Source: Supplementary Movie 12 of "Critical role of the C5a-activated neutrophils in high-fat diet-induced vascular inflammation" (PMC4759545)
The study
The authors feed mice a high-fat diet or normal chow and use intravital fluorescence microscopy of the femoral artery in living, anaesthetised, ventilated mice to examine how leukocytes interact with the vessel surface, and which cell types and signals are involved.

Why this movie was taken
It is the vehicle control for a monocyte-depletion experiment (Movie 11, clodronate liposomes). A male LysM-eGFP mouse on high-fat diet for 4 weeks received PBS(-); imaging in this experiment was 24 h after treatment. In this line GFP is strong in neutrophils and about a tenth as bright in monocytes. The general protocol also injects rhodamine 6G to label leukocytes; whether this greyscale movie shows GFP or rhodamine is not stated. Single panel, left femoral artery at the epigastric branch, 20x water-immersion objective. Recordings were 1 min at 5 frames per second, but this file has 60 frames, so its frame interval is uncertain. No clock or scale bar.

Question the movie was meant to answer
Without monocyte depletion, how do fluorescent leukocytes behave at the femoral artery surface, as the comparison for the depleted mouse?

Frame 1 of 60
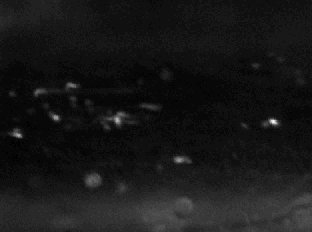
The system is the wall of a femoral artery in a living mouse after four weeks of high-fat diet, where circulating leukocytes meet the endothelium. In a healthy artery, fast flow and high shear keep most leukocytes from touching the wall. In other inflamed vessels, endothelial selectins slow passing cells into rolling, and chemokine-activated integrins then hold them. Hyperlipidaemia probably pushes this endothelium toward that state. This mouse received PBS, so its monocytes should still be present, and the movie sets the level of interaction against which monocyte depletion will be judged.

At the start, the artery lies as a dark band between hazier perivascular tissue, and a modest number of labelled leukocytes already appear within its outline. Several are compact and sharply focused, which suggests cells held or moving slowly at or near the wall. A bright cell with a dimmer spot against it could be two cells in contact or one that moved during the exposure. Others are drawn out along the vessel axis, and a faint thin streak runs the same way; these could be cells moving during the exposure or cells flattened along the flow. The large dim discs are probably cells out of the focal plane. One frame cannot separate rolling from firm adhesion, and because the fluorophore is unstated, brightness cannot sort neutrophils from monocytes.

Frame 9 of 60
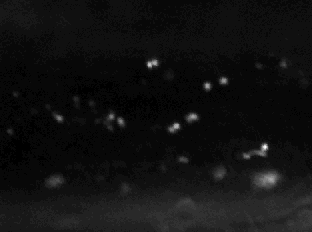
Leukocytes are being caught from the flow and slowed into rolling along this artery's inner surface. Blood evidently runs right to left. Twice, a cell arrives as a long streak with a compact leading end, then advances in short, fairly even steps in the upper part of the vessel; this looks like capture, probably by selectin bonds forming and breaking under shear. In midvessel, the bright cell with a dim spot against it at the start was probably a single roller. It moves on as one compact cell, then two equally bright cells appear just downstream as a faint trail reaches in from upstream, so a newcomer has probably been caught behind it. The cell still near the lower wall is another newcomer, since the earlier one there has gone.

The large dim disc also creeps downstream, so at least one out-of-focus cell is interacting with the wall. Meanwhile the cell and small cluster farther downstream barely move, consistent with integrin-mediated adhesion. New arrivals bring more rollers into view than at the start. Paired spots may be single cells jerking forward within one exposure, so counts are approximate.

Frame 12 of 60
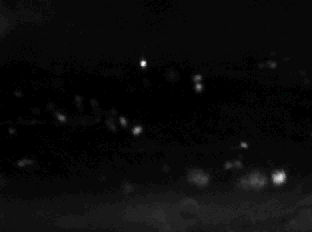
Leukocytes on this arterial wall are rolling at different speeds, and new arrivals are matched by losses. The leading cell near the upper wall shortens its step from frame to frame until it barely creeps, probably because more selectin bonds, or early integrin bonds, hold it against the shear. Just upstream, a trailing cell covers more ground than its neighbour and draws level, so bond strength or local flow differs even between adjacent cells. Along the lower wall, one cell keeps a fairly steady roll and the blurred discs also advance, joined by a bright newcomer upstream.

Other contacts fail: the rear cell of the midvessel pair and the downstream disc vanish from view, probably detaching, although a lurch or focus change could hide them. The brightest spot in the cluster I called adherent was gone one frame later, so it was only passing or weakly held. The cluster's dim cells and their bright neighbour shift only with the tissue, which supports firm adhesion.

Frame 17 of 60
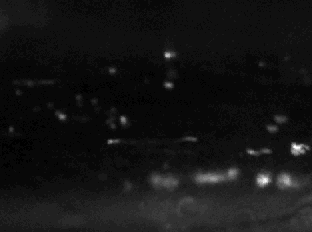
The artery is recruiting more rollers than it loses, yet none of the moving cells I could follow has settled into firm adhesion. Several leukocytes enter from upstream, including a side-by-side pair and a bright, irregular clump that may be several cells or one jerking within an exposure. The slowed cell near the upper wall did not arrest as its creep suggested: it lengthens its steps again, so its extra bonds were probably transient.

One roller in the lower half advances evenly, then appears as two bright ends joined by a faint line. It probably tore free, skipped several cell lengths downstream and was caught again, as expected when shear breaks the last few selectin bonds. One of the paired cells disappears, and the bright midvessel roller is lost downstream, while the paired cell's former partner keeps a steady pace. The blurred discs along the lower wall roll slowly at unequal speeds, so followers close on leaders. Only the downstream cluster and its few neighbours hold their places.

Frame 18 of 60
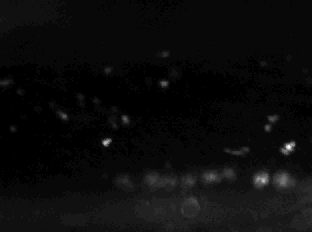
The cell that tore loose in the lower half is back on the endothelium: only its downstream end remains, now a compact cell that has advanced about its own width. This supports the earlier reading of one leukocyte skipping and being recaptured, probably because new selectin bonds formed once it touched the wall again.

Just downstream of the bright clump, a roller goes faster than its neighbours. Its lobed trace begins about where the last one ended, so it is probably a single cell covering ground during the exposure. The side-by-side pair instead slows together, the upper cell closing on its partner, while the clump advances with its lobes together, so it may be a small aggregate.

Along the lower wall, one long smear resolves into two blurred cells, showing that cells there roll close together. The downstream cluster shifts slightly upstream as a group, which is tissue motion, so it still appears firmly adherent. No roller clearly arrests.

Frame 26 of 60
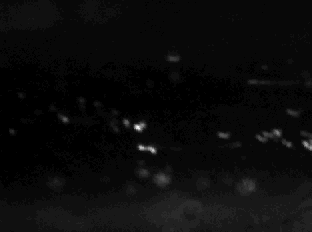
Leukocytes are still being recruited to this endothelium, but most are travelling along it rather than stopping. The bright clump was not an aggregate, as I suggested: its lower cell pulls ahead, leaving one bright roller. That roller advances steadily, then probably tears loose. Only a faint trace remains near its expected place, while a bright doublet with a trailing streak appears well downstream, where the slower lower cell was due. The doublet is therefore probably two cells, the bright roller having skipped ahead and been caught again beside its dimmer former companion.

Another bright cell slows next to the adherent cells. It could be the survivor of the side-by-side pair after a similar skip, but it is two to three times brighter, so a fresh arrival is at least as likely. It still creeps, so its bonds have strengthened without arresting it. Those adherent cells keep their positions relative to one another.

Upstream, several rollers enter close together and advance slowly as a loose train. Shared adhesive endothelium could explain this, as could leukocyte-to-leukocyte capture, which L-selectin and PSGL-1 mediate in other vessels. Along the lower wall the blurred rollers thin out; some move downstream, but a focus change may hide others.

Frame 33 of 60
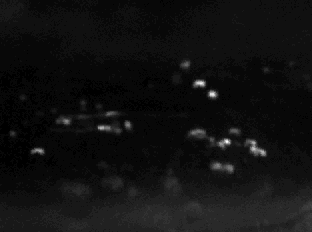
The endothelium keeps catching leukocytes, but even near-stopped cells can still be pulled loose. A long streak upstream becomes a compact bright cell, a clear capture; it creeps at first, then rolls faster beside a second new arrival. A side-by-side pair also appears in the lower half and advances together, while the loose train keeps moving.

The doublet well downstream behaves as two cells: the dimmer one slips past its bright companion and leaves as a faint curved trail, probably rejoining the flow. The bright roller then jumps several cell lengths and is caught again, settling into short, steadier steps, as expected if its last selectin bonds broke and new ones formed. The creeping cell beside the adherent cluster almost stops for several frames, then jumps past its compact neighbour, so any integrin bonds it formed were probably too few or too weak to hold it. Two upstream rollers vanish as faint streaks appear along their paths, suggesting detachment and fast travel. The compact neighbour and dim cluster shift only with the tissue, so they remain the firmly adherent cells. Blurred cells still roll along the lower wall.

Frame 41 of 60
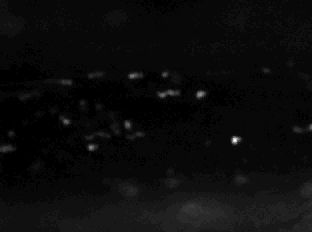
Recruitment continues, but rolling has shifted from the lower half of the vessel to its upper part. The crowded train in the lower half moves downstream or is lost without clear arrest. Behind it, one bright leukocyte enters and rolls on in uneven steps, probably as its selectin bonds form and fail by turns. In the upper part, a bright cell slows to a creep while others appear beside it, forming a file of three before they spread out. A local patch of sticky endothelium could catch them all, or the slow cell may help capture followers. Another file rolls just above them. The shift may simply reflect uneven delivery of cells by the blood.

The compact neighbour and dim cluster still hold. Farther downstream, the other bright held leukocyte also stays put as rollers pass. It has kept the same distance from the compact neighbour since the first frame, so it was firmly adherent from the start and has not newly arrested. Most contacts therefore remain transient, and the cells that hold are ones that were already holding.

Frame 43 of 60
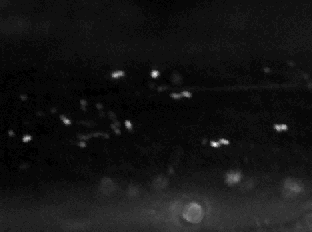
The artery's sticky upper file is breaking up: its cells are released one at a time while their neighbours keep rolling. The leading paired spot stretches into a faint smear a little downstream, then is gone, which probably marks selectin bonds failing under shear and the cell rejoining the flow. Behind it, the bright roller creeps and then takes a longer step, as does the bright leukocyte in the lower half, so a near-stop does not commit either cell to arrest. Two rollers just above keep steadier, shorter steps. Several well-separated rollers double at once, with similar tilt, which supports single cells caught at two positions, perhaps driven by a shared pulse.

A long thin upstream streak ending in a faint cell is probably a fast leukocyte passing near the wall; capture is not yet shown. The compact neighbour and the held cell downstream of it stay put, strengthening firm adhesion for both. Along the lower wall, two blurred leukocytes come in from upstream and roll slowly, one well behind the other. A disc outside the lumen sharpens at the same time, so a focus shift probably adds to their brightness.

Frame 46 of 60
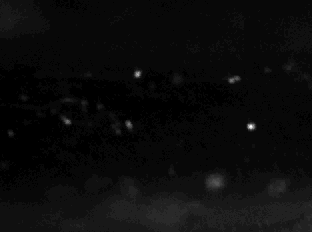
The artery is now losing rollers faster than it captures them, while its adherent minority holds. In the lower half, the bright leukocyte lengthens its track each frame, thins to a streak and is gone, probably as successive selectin bonds fail under shear. The fast streak noted last time probably was a capture: a bright cell appears just beyond its end and rolls briefly, then a long thin trail runs downstream from it and it disappears. The earlier roller beside it is lost too, and the leading upper cell leaves only a faint spot.

Capture has not stopped. An upstream streak shortens into a slower cell, and another roller's two separated spots collapse into one compact cell, which strengthens the two-positions reading. The following upper cell and two blurred lower-wall cells keep rolling. The compact neighbour, dim cluster and held cell downstream stay put. The whole field dims and the outside disc fades, so losses among faint cells are uncertain.

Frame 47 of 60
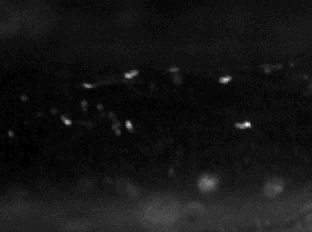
The endothelium is catching cells again, so the net loss of rollers I described last time was brief. Ahead of the bright upper roller, a leukocyte new to this stretch appears as a compact bright end with a long thin trail behind it. It probably arrived fast and slowed within one exposure as selectin bonds formed, but only its next position can show whether they hold. Farther back near the upper wall, a dim two-lobed roller also appears where none was visible before, so the upper file is refilling from both ends.

Established rollers keep advancing by about a cell width. The leading upper cell and the lower-half cell stretch from one compact spot into two lobes, while the trailing upper pair draws together. These rollers are out of step, which favours each cell's own bonds breaking and reforming over a shared pulse. The lower-half cell's brighter upstream lobe suggests it paused there before slipping.

The two blurred lower-wall cells also roll, at unequal speeds. As the field brightens again, the dim cluster, compact neighbour and held cell remain in place, consistent with firm adhesion.

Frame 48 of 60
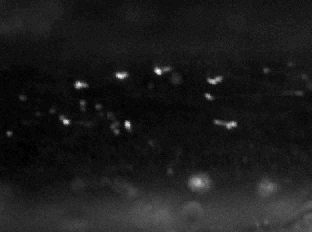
The newly caught leukocyte has stayed on the endothelium, confirming the capture that was uncertain last time. Its long trail is gone, and it has advanced about a cell width at the front of the upper file, so its first bonds, probably selectin, carried it from fast travel into rolling.

Another leukocyte appears as a compact cell just below the trailing upper roller. A very faint line seems to link it to a streak far upstream, so it probably came in fast and was caught within one exposure; a separate passing cell could also have made the streak.

No bright roller is lost. The roller behind the front two takes a longer step, and the lower-half cell stretches downstream from a brighter upstream end, probably pausing before its bonds gave way. The blurred lower-wall cells still roll. The dim cluster, compact neighbour and held cell downstream shift together only slightly, so they remain the adherent minority.

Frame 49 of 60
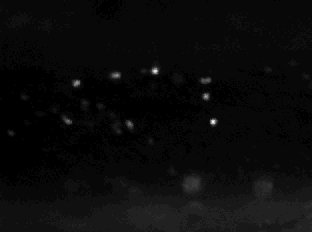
The endothelium has kept the second newcomer, now a compact cell that has advanced less than its own width, so its capture holds and it is rolling slowly. The upstream streak has gone and no extra bright cell appears. That fits the streak being this cell's arrival track, though a separate cell passing by is still possible. The trailing upper roller takes a longer step and draws level with the newcomer, so neighbouring cells still roll at different speeds.

In the lower half, the stretched trace collapses to one compact leukocyte near its former downstream end. This supports a single cell that paused, slipped and was held again, probably as fresh selectin bonds formed. The three upper rollers ahead advance modestly, and the blurred lower-wall cells also roll, at unequal speeds.

No bright roller is lost or arrests. The adherent minority shifts slightly upstream together, which is tissue motion. The field dims again, so fading of faint cells cannot be read as detachment.

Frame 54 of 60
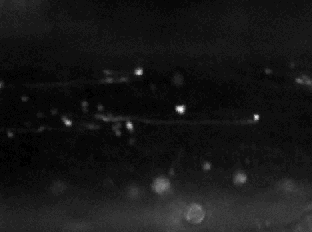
The endothelium is losing much of its rolling population while catching a few replacements. The second newcomer, whose capture I said held, rolls briefly, stretches and leaves a long faint streak downstream, so its bonds were short-lived. The lower-half leukocyte also tears loose, its trace thinning as it skips past the compact neighbour. The upper file breaks up too: its front cell runs to the downstream end of view, the next fades out, and the trailing cell smears.

A streak shortens into a compact roller midvessel, a capture that persists. Another bright arrival skips, pauses, then probably pulls free within one exposure: a bright spot marks its pause, and a long trail ends in a smear near the adherent cells. Selectin bonds failing under shear, then partly reforming, would explain these stop-and-go tracks.

One upper roller slows to a creep without arresting. The adherent minority holds, and blurred lower-wall cells still roll, though the sharpening outside disc indicates a focus shift.

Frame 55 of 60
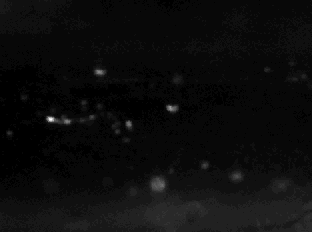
The creeping leukocyte in the upper file has broken loose but stayed on the endothelium. The faint mark downstream of it last time was probably the start of this slip, because the original position is now empty and a short, bright trace lies just beyond that mark. The two smeared cells below it have left only a faint line, so they probably rejoined the flow.

The midvessel arrival has vacated its upstream pause, supporting one fast cell rather than two. Its track now runs past the held cell downstream of the compact neighbour to a bright end, so it was probably recaptured there as new selectin bonds formed. The held cell shows as a bead on the track, at its usual place and brightness, so it was passed rather than displaced.

The other midvessel roller stretches forward about a cell width. The compact neighbour and dim cluster shift only with the tissue, while the blurred lower-wall discs move slightly farther, consistent with slow rolling. The field dims and the outside disc nearly disappears, so fading of the dim upstream group is not evidence of detachment.

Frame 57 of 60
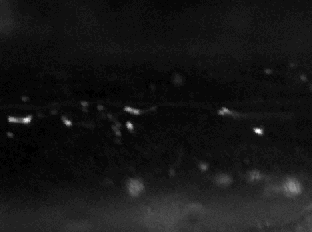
The endothelium is replenishing its rollers as older ones leave. Two bright leukocytes come in from upstream. The first appears with a faint trail, then becomes compact and advances only about its own width, so it has been captured into rolling. The second shows a bright end and a long trail in this frame, probably just slowed by its first selectin bonds. A separate thin line running to the downstream edge is probably a leukocyte passing too fast to be held.

The upper creeper, loosened earlier, takes one more short step and is gone. The midvessel roller advances slowly, then leaps, consistent with its bonds failing.

The fast arrival recaptured beyond the held cell rolls on toward the downstream end of view, while the held cell itself stays put. Contact between a passing roller and an adherent cell therefore neither stopped the one nor dislodged the other. The dim upstream cells also hold their places. Along the lower wall, blurred leukocytes keep rolling, and another bright one has appeared behind them.

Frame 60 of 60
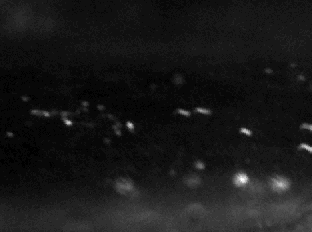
The arterial endothelium ends the movie still catching leukocytes and passing most of them along. The second newcomer was probably two cells: its lobed body separates into one leukocyte that pulls ahead and one that lags, and both then roll on. The first newcomer advances in small, even steps, so its selectin bonds are probably still forming and breaking in balance. The midvessel roller did not detach when it leapt; it rolls slowly among the adherent cells, then leaves a beaded track to a bright end farther downstream, probably a slip slowed by brief new bonds. Two more bright leukocytes enter from upstream.

The lower-wall cells roll at unequal speeds, while the compact neighbour, dim cluster and held cell keep their places. In this PBS-treated mouse, therefore, rolling is frequent and most contacts are transient, but about a dozen cell-like spots, two bright and the rest dim, have held from the first frames to the last. Without cell identity, this movie cannot say how many of these cells are monocytes.

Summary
In this high-fat-diet artery, the endothelium repeatedly catches leukocytes from fast flow, lets them roll, and usually releases them. Selectin bonds breaking and reforming under shear would explain this, although no molecule is tested here. Real elapsed times are unknown because the frame interval is uncertain.

Captures appear by frame 9. Blurred cells line the lower wall by frames 17-18. Many cells roll in the lower half near frame 26, numbers in view peak around frames 33-41, and rolling then lies mainly in the upper part. Losses exceed arrivals around frame 46, captures resume at 47-49, many rollers leave by 54, and replacements enter through frame 60.

After removing a slow upstream tissue drift, about a dozen cell-like spots in the lumen keep their place from the first frames to the last. Two are bright, the compact neighbour and the held cell downstream of it; the rest are about a tenth to a third as bright. No spot clearly joined or left this group.

Each frame is scaled to its brightest cell, so the field dims whenever a roller is compact and bright. Dimming and brightening of the whole field therefore say nothing about detachment, recruitment or exposure. Held cells are no more elongated in the brighter frames, so the two-lobed shapes of rollers mostly reflect their own movement during an exposure.

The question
Without monocyte depletion, fluorescent leukocytes roll frequently along the femoral artery surface at unequal speeds, while a stable group stays firmly adherent. I saw no roller convert to lasting arrest. Frames 47-49 show capture followed by rolling, 46 and 54 show losses, and frames 1, 18, 43, 49 and 60 together show the held cells.

The movie answers the question clearly for qualitative behaviour but only partly as a comparison. The depleted mouse in Movie 11 also shows frequent rollers, with no obvious reduction, so many of these cells are probably not monocytes; one mouse each cannot show the size of any effect. The four-week normal-chow movie of the same study, from another mouse line, shows almost no bright rollers. Rolling speeds and rates cannot be given without a known interval and scale. The interval also matters for adhesion: an earlier femoral-artery study counted a cell as adherent if it did not move for 3 s [PMC3098847]. At 5 frames per second the held spots would pass that test, but the cell that nearly stops in frames 26-32 would not; at one frame per second it might.

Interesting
1. Rolling and firm adhesion look uncoupled: the held cells were present at the start, and rollers pass them without joining. Arrest may be rare, or limited by chemokine activation. I am fairly sure of the pattern, but not the cause. Longer recordings with integrin or chemokine-receptor blockade would test it.

2. Most held spots are much dimmer than the rollers. If this is GFP, some could be monocytes; depth, focus or non-cellular debris could also explain them. My confidence in identity is low. Monocyte-specific and Ly6G labelling, with optical sectioning, would decide.

3. One dim cell at the downstream end creeps downstream in small steps throughout, about one and a half cell widths relative to held neighbours that stay fixed. It follows the tissue's small jitters, so it lies on the vessel, and its continuous track argues against one cell replacing another. It could be crawling, as patrolling monocytes do in other vessels, or rolling very slowly. I am fairly sure of the movement, but not of the cell type. Tracking subset-labelled cells with LFA-1 or Mac-1 blockade would test this.

